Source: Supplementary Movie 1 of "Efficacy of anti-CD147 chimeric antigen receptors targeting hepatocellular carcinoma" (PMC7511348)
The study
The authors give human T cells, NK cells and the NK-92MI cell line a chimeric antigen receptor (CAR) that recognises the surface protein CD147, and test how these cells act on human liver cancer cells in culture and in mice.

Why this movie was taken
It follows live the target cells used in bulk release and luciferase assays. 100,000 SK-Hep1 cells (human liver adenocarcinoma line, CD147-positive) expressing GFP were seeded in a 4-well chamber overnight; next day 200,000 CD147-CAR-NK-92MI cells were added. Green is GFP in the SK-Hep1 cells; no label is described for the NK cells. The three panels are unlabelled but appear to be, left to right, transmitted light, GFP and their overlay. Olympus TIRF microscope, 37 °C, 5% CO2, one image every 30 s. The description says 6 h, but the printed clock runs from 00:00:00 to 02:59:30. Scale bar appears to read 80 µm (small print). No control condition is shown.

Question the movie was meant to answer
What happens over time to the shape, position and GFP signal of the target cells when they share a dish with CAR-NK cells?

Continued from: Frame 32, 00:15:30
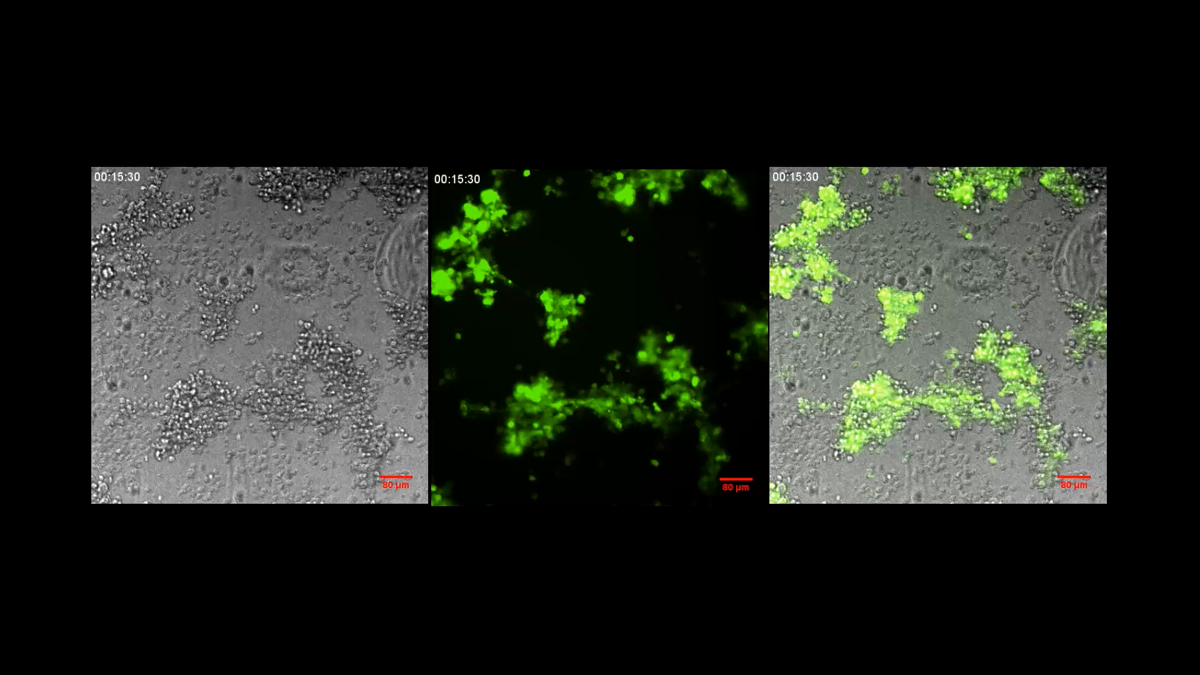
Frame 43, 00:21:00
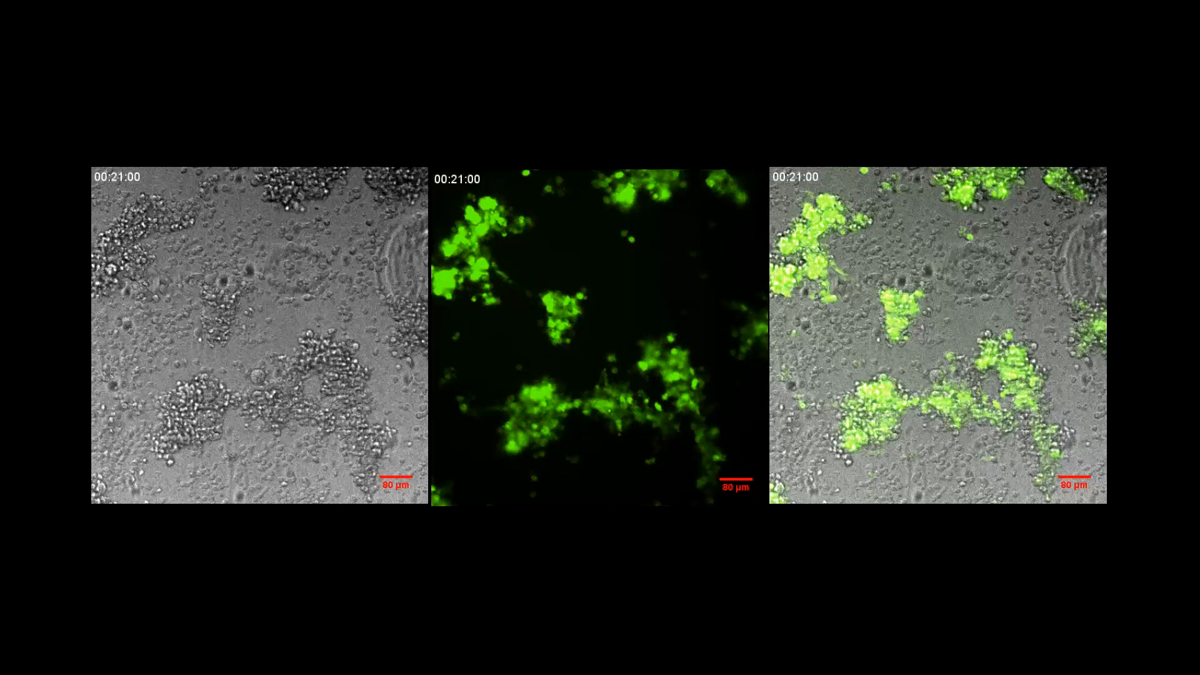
The tumour cells have moved from rapid collapse to slow tightening, with typical movement falling from about 3 to under 2 µm per minute over this interval. The lower-left mound becomes rounder in transmitted light, and by 00:19:30 the central strand has drawn in, leaving only a narrow neck between them. The link survives, so both sides still carry load. The wedge hardly moves.

Below the upper-left clump, a small bright group breaks into separate, round GFP-filled bodies from about 00:18:00. These may be rounding cells or large blebs; both fit NK-induced death, but simple detachment could also produce them. The bright bead on the nearby tether dims only at the end, too small a change to call leakage.

Above the central strand, a large, pale, nearly GFP-negative body stands out as a smooth sphere of about 30 µm. It is not a new balloon: a teardrop-shaped cell with a tail lay at this spot from the start, lost the tail by about 00:09:30 and rounded up by about 00:16:00. It is probably an anchored cell that rounded when its attachment let go, like its neighbours, though some swelling is possible. Most clumps still retain GFP, so widespread rupture has not begun.

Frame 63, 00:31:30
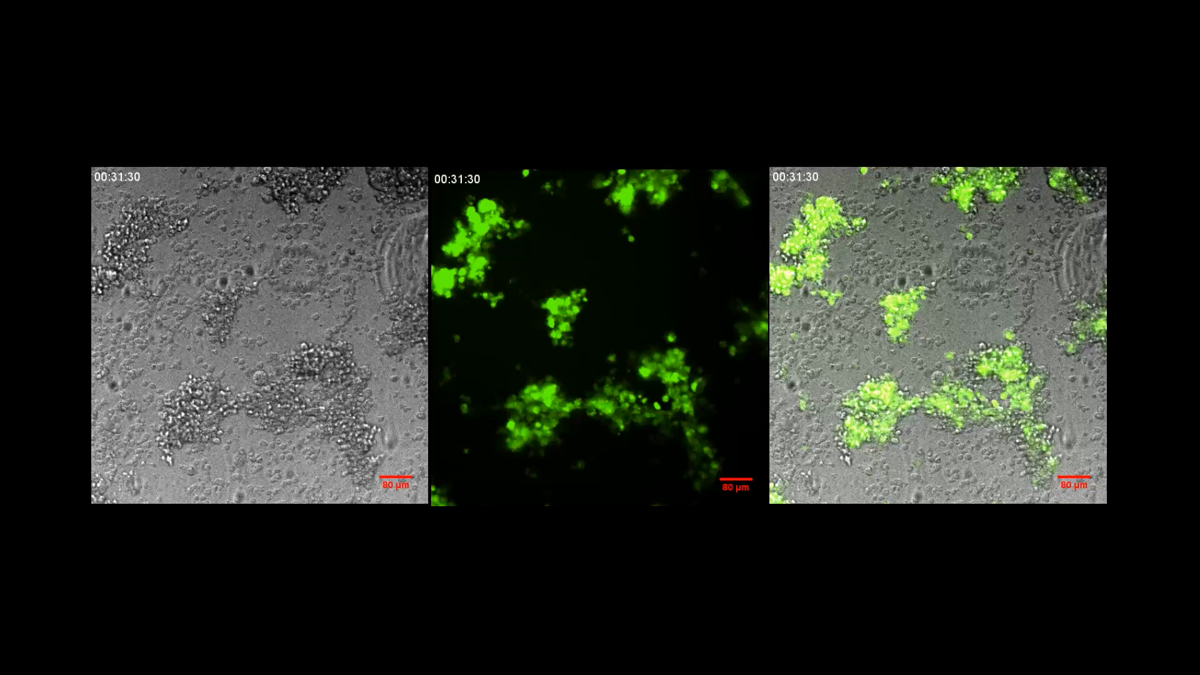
The tumour network loses another tension-bearing link, then mostly loosens at its margins while its cells keep GFP. At 00:21:00 a thin GFP-filled process still runs from the upper-left clump toward the wedge. By 00:23:00 it is broken into beads, and by 00:26:30 the bead nearest the wedge has been drawn into it and almost nothing is left between. It probably snapped or lost an anchor, retracted toward its ends and beaded, as thin cell extensions often do when tension drops.

The wedge then changes slowly, drawing in on the released side while small round GFP bodies stand out at its opposite corner. The right-hand cluster loses its hazy fringe, and the central strand looks more granular. These changes fit rounding and weaker cell contacts; blebbing from NK attack is possible, but no hit is resolved.

The pale rounded cell persists without obvious bursting, so rounding alone has not killed it, and the neck beside the lower-left mound holds. Slight local dimming tracks focus and shape too closely to show leakage.

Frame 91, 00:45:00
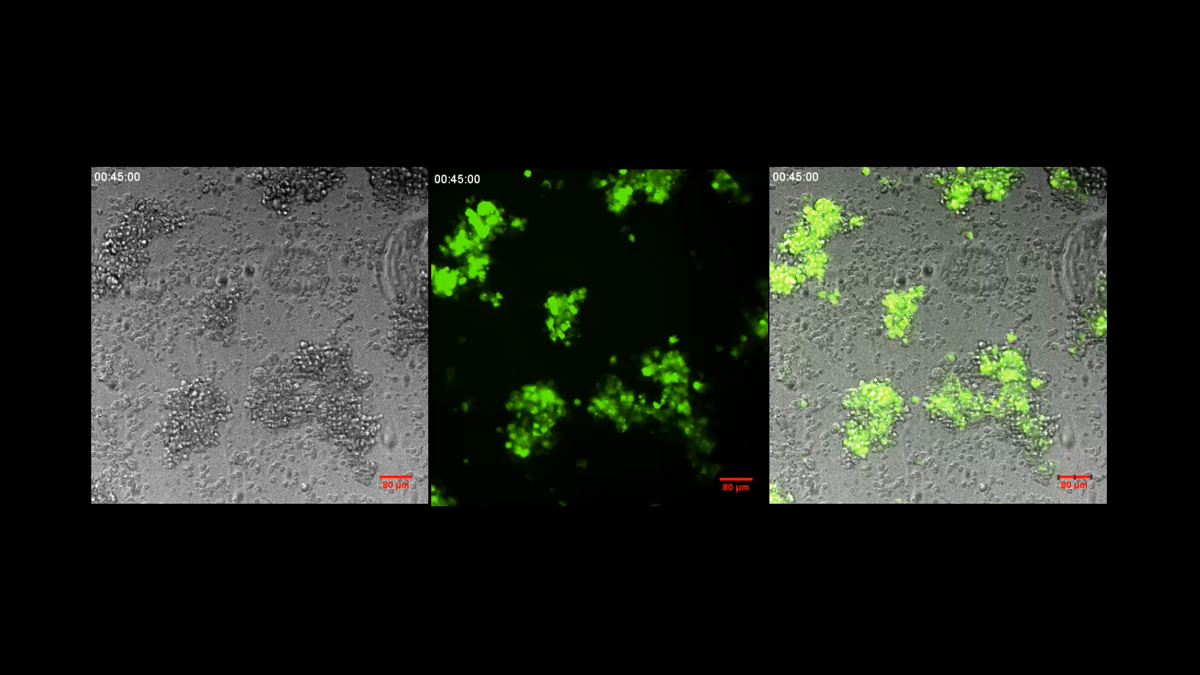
The neck between the lower-left mound and the central strand finally parts, about half an hour after it began to look strained, leaving two separate tumour-cell aggregates. It is thin but continuous at 00:38:30 and open by 00:39:00. One round, GFP-filled cell stays in the gap, while neighbouring neck cells withdraw to either side within the next half minute. The aggregates themselves barely move and there is no large recoil, so most of the tension had probably been shed already; slow loosening of cell–cell contacts would explain this late failure.

The mound then becomes more compact, and individual round cells stand out within it and the wedge. Its cells are probably losing spread contacts and shortening their cortex; early blebbing is possible.

A lone, already weak cell on the bare substrate between the upper-left clump and the mound loses roughly half of its remaining GFP between about 00:36:00 and 00:45:00. Its outline does not broaden as defocus would make it, so this may be an early leak, with unlabelled cells, probably NK cells, close by but no hit resolved. Most other cells, including the stranded one, keep their GFP. By 45 minutes, cohesion and shape have changed far more than membrane integrity.

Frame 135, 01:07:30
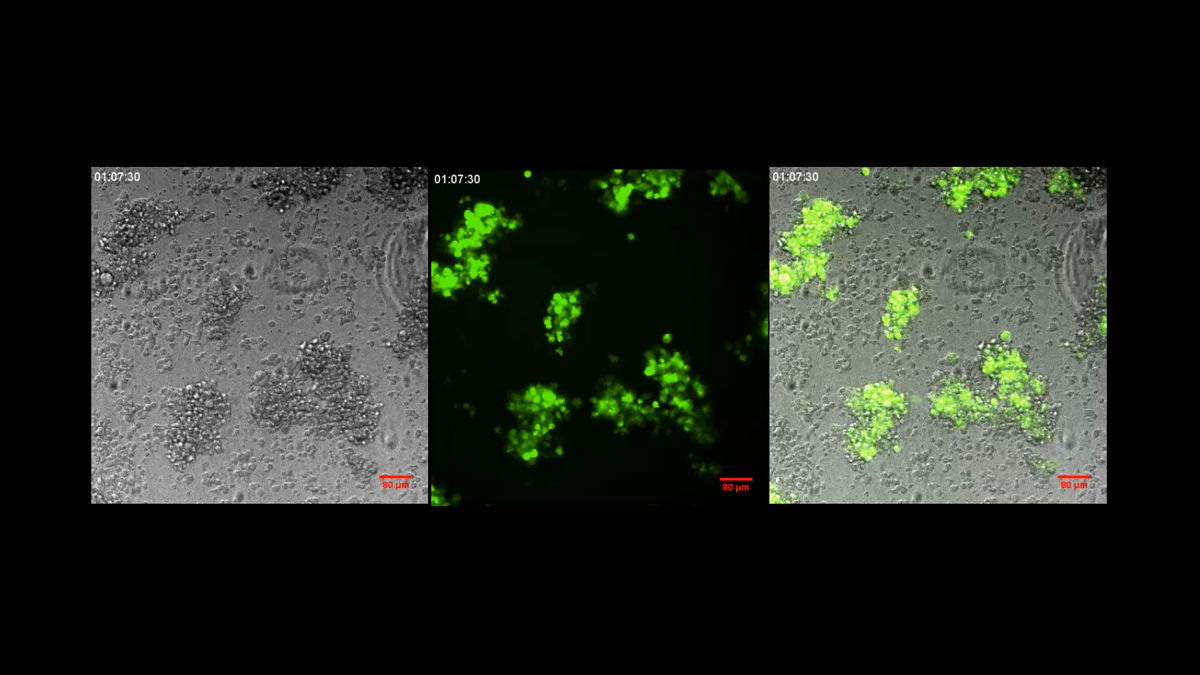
An individual tumour cell now gives the first good evidence of membrane failure, while the large clumps still hold most of their GFP. The isolated cell above the central strand keeps a steady signal until about 01:02:30, then loses about a third of its total GFP by 01:07:30. It stays in place in transmitted light with unlabelled cells, probably NK cells, pressed against it, so soluble GFP is probably escaping through a damaged membrane.

The cell stranded between the mound and the strand behaves differently. Its peak drops sharply between 00:51:00 and 00:53:00, but the spot broadens and most of its total signal remains. It has probably lifted out of focus rather than ruptured.

A cell above the right-hand cluster rounds up and opens a GFP-free interior about 10 µm across, becoming a ring by about 00:59:30. Its total GFP is unchanged, so it is still sealed; a vacuole, an engulfed cell or an NK cell lying over it would all fit.

The wedge's upper tip fades slowly. The lower tail of the right-hand cluster separates and loses about a quarter of its GFP while persisting in transmitted light, so leakage there is possible. NK killing fits these scattered injuries, but no hit is resolved.

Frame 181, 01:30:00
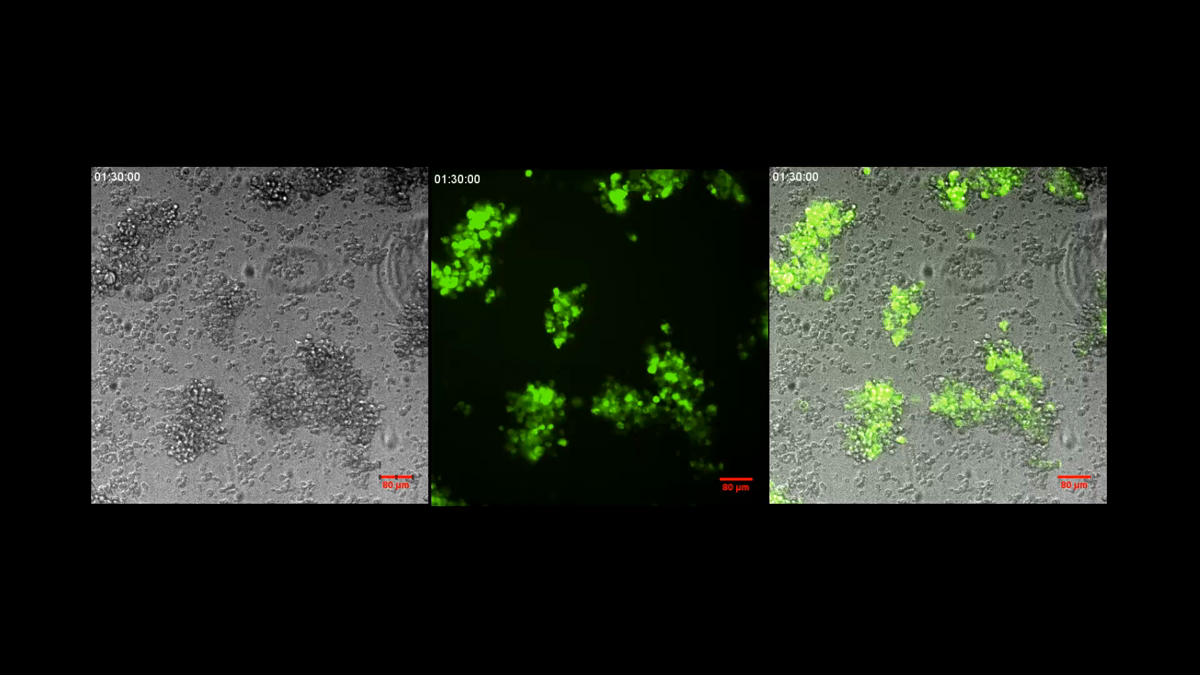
GFP loss runs almost to completion in one isolated tumour cell, while most clumped cells still hold GFP. The cell above the central strand falls to under a tenth of its original total by about 01:19:30, in place and with unlabelled cells packed against it. Its signal drops in total and does not merely spread out, so soluble GFP has probably escaped through a failed membrane.

The ring-like cell above the right-hand cluster takes a different path. Its hollow closes and it becomes irregular, mostly between 01:11:30 and 01:23:00, then compacts. It shifts about 25–30 µm away from the cluster as unlabelled cells, probably NK cells, gather around it. Its total GFP stays within a few percent, so despite the deformation it is still sealed. This is the clearest prolonged contact so far, though no synapse or hit is resolved.

The wedge reorganises without dispersing. The small GFP bodies trailing from its lower end are gathered into a compact tip by 01:30:00, probably by residual contacts, while a beaded arm extends from its opposite corner. That arm could be displaced cells or blebs. The wedge and the central strand have each lost about 15% of the GFP they had at 45 minutes, the upper-left clump much less.

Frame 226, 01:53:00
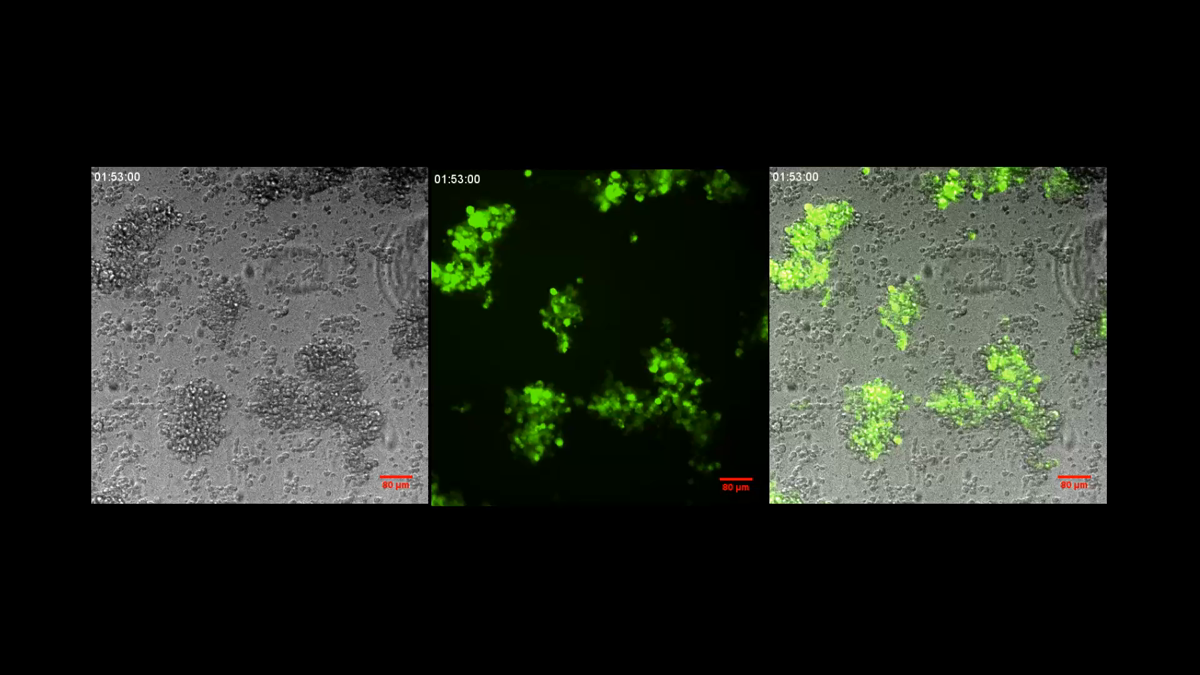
GFP loss is now plain inside the clumps, so membrane failure is probably no longer confined to isolated cells. In the wedge, the body dims from about 01:37:30, while a few round cells at its edge and lower tip stay bright; its total is down by a quarter since 45 minutes. The wedge persists in transmitted light at unchanged sharpness, so its cells probably leaked soluble GFP rather than left or drifted out of focus. By 01:49:30 only a thin GFP-positive strand joins the tip to the body, and the beaded arm is reduced to little more than one small round body.

The formerly ring-shaped cell above the right-hand cluster now fails. It holds most of its GFP until about 01:44:30, then loses almost two-thirds by 01:53:00 while wrapped by a group of unlabelled cells, probably NK cells. It had been in that company for some 20 minutes, so contact came well before leakage, as expected for NK killing.

The upper-left clump opens a GFP-poor gap along its inner flank from about 01:41:30. Cells there may have leaked, pulled apart or been covered. Neighbours with such different fates fit separate NK hits better than one shared insult such as bleaching, but no synapse is resolved.

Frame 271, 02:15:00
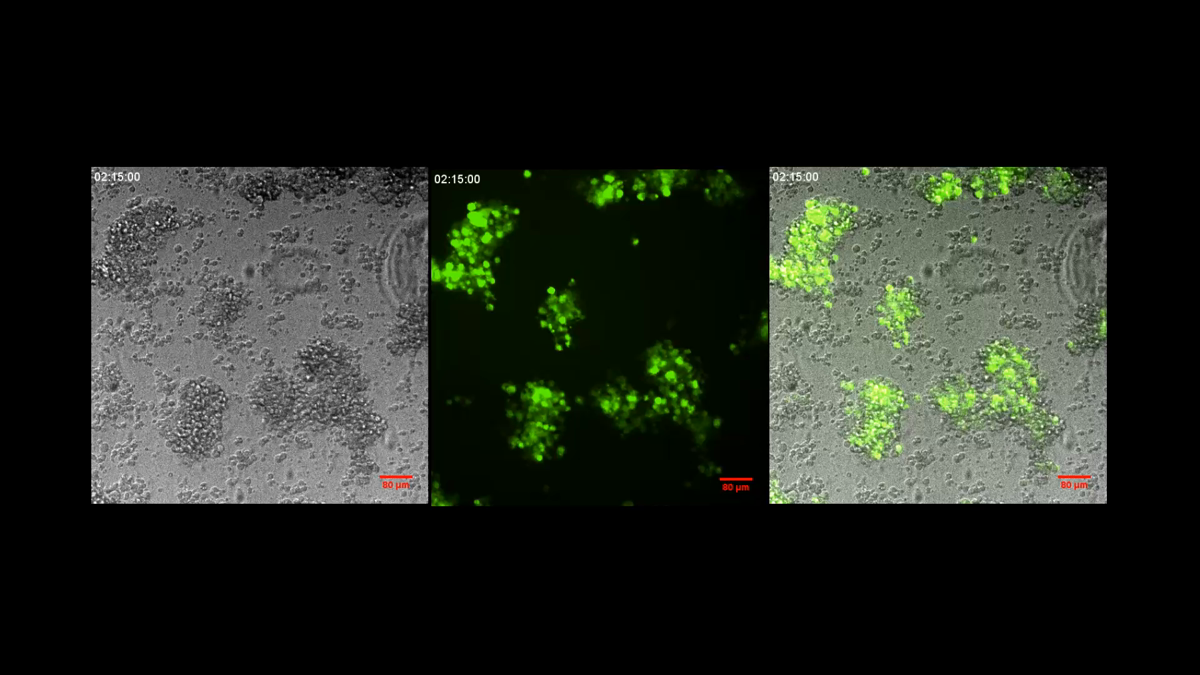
The tumour clumps now lose cohesion from within, cell by cell, while many cells still hold GFP. At the wedge's lower tip, the compact mass opens into separate round bodies between about 02:00:00 and 02:04:00, and the thin strand above it then becomes a row of beads by 02:15:00. The residual contacts that gathered the tip have probably loosened. The beads may be fragments of a dying cell or blebs, but they still hold GFP, so they are probably sealed. The wedge's body fades little further, so its leakage has slowed.

The cell stranded beside the mound returns as a sharp, bright, round body at the same place between about 01:54:30 and 01:57:00. It was therefore alive or at least sealed all along, lifted out of focus and now settled back. No unlabelled cell clings to it, unlike the cells that leaked.

In the upper-left clump, round cells stand out along the inner flank, and a dark crescent cuts into the large bright mass from about 02:07:30. The central strand's GFP shrinks to a tighter knot with a lower total.

Unlabelled cells, probably NK cells, lie in small groups on the bare substrate, as NK-92 cells do in culture (PMC11555828), so not all are engaging targets. No hit is resolved.

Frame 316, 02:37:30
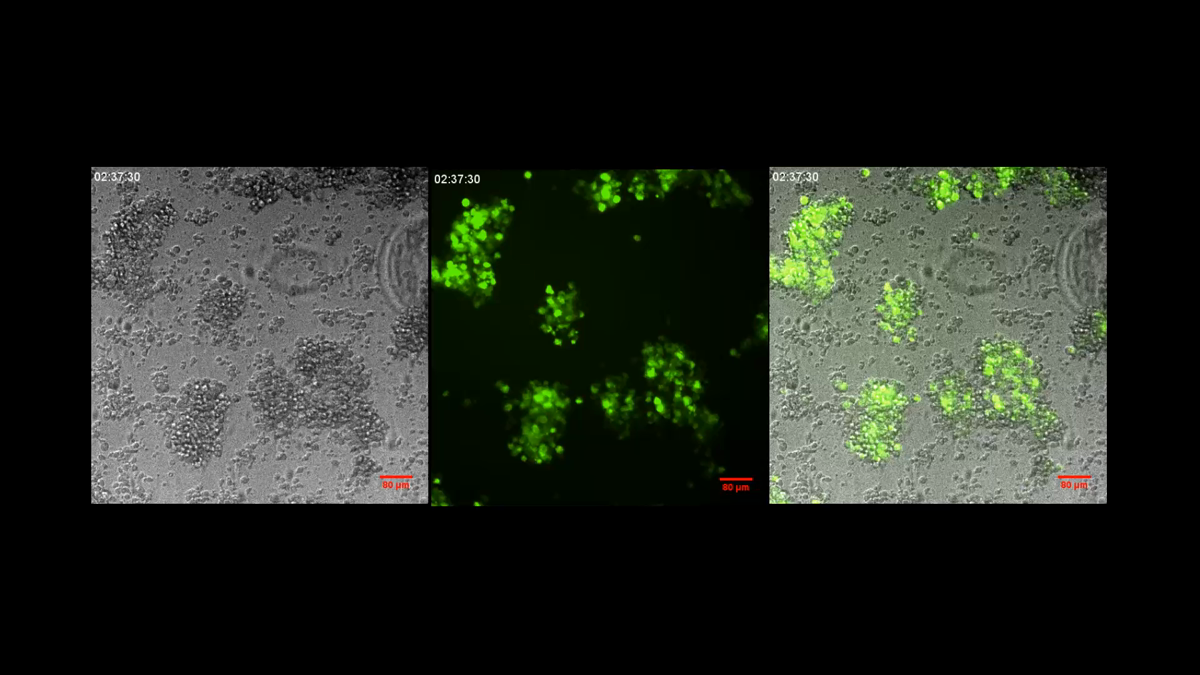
Tumour cells keep losing GFP one at a time, now at the clump margins and inside the larger aggregates. At the tail of the upper-left clump, a round cell holds its signal until about 02:26:30, then becomes irregular and loses about 90% of it by 02:33:30, with unlabelled cells against it and bright neighbours nearby. Loss this local, fast and complete fits a ruptured membrane.

The isolated cell in the open space had kept its GFP undiminished since the start, so bleaching is slight. From about 02:22:00 it too begins to fade, more gradually, while pressed against a large group of unlabelled cells, probably NK cells. It had touched such cells for over an hour first, so contact alone is not enough to break it.

In the wedge, the beads at the lower tip shrink and fragment without scattering, so remnants of dying cells probably stay stuck together. The central strand, now at about half its 45-minute GFP, breaks into smaller foci, and the right-hand cluster grows patchier. Both persist in transmitted light at steady focus, so leakage or covering by unlabelled cells fits better than departure.

The stranded cell beside the mound, free of such contacts, stays sealed and bright. No single NK hit is resolved.

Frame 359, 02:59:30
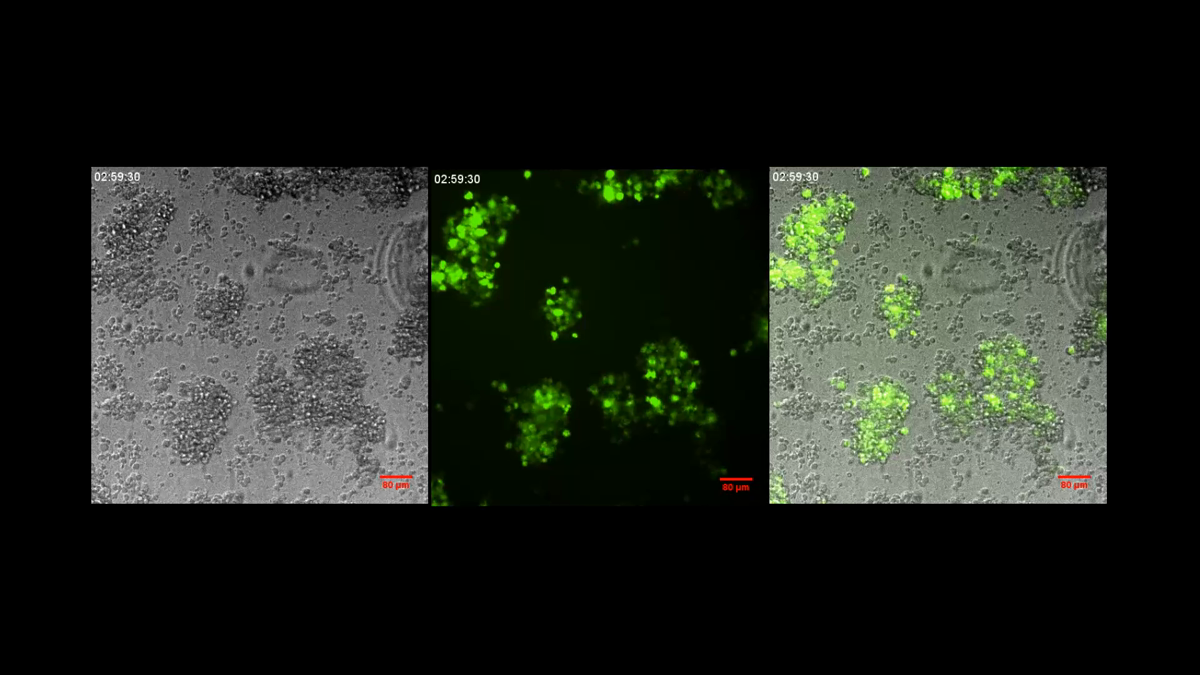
Tumour-cell damage continues unevenly, leaving some cells bright beside neighbours that have lost most of their GFP. At the wedge's lower tip, the small beads disappear or merge, mostly by 02:48:00, leaving two compact GFP-filled bodies that persist. The beads were probably fragments of dying cells that leaked or were gathered in. The wedge's body looks fainter around a few bright round cells yet persists in transmitted light, so leakage still fits better than departure.

In the upper-left clump, GFP-poor spaces divide the bright cells into smaller groups from about 02:44:30; cells there may be leaking, separating or being covered by unlabelled cells. The isolated cell in the open space falls to about a quarter of its former total, still beside its group of unlabelled cells. The stranded cell has the opposite fate: it moves to the mound and joins it by about 02:44:30, still full of GFP, so surviving contacts can still gather cells.

Compared with 45 minutes, GFP now stands at about 80% in the upper-left clump, two-thirds in the mound, 60% in the right-hand cluster and about half or less in the wedge and central strand. This uneven, unsynchronised loss fits NK killing, but without a control or resolved synapses the movie cannot show that the CAR caused it.

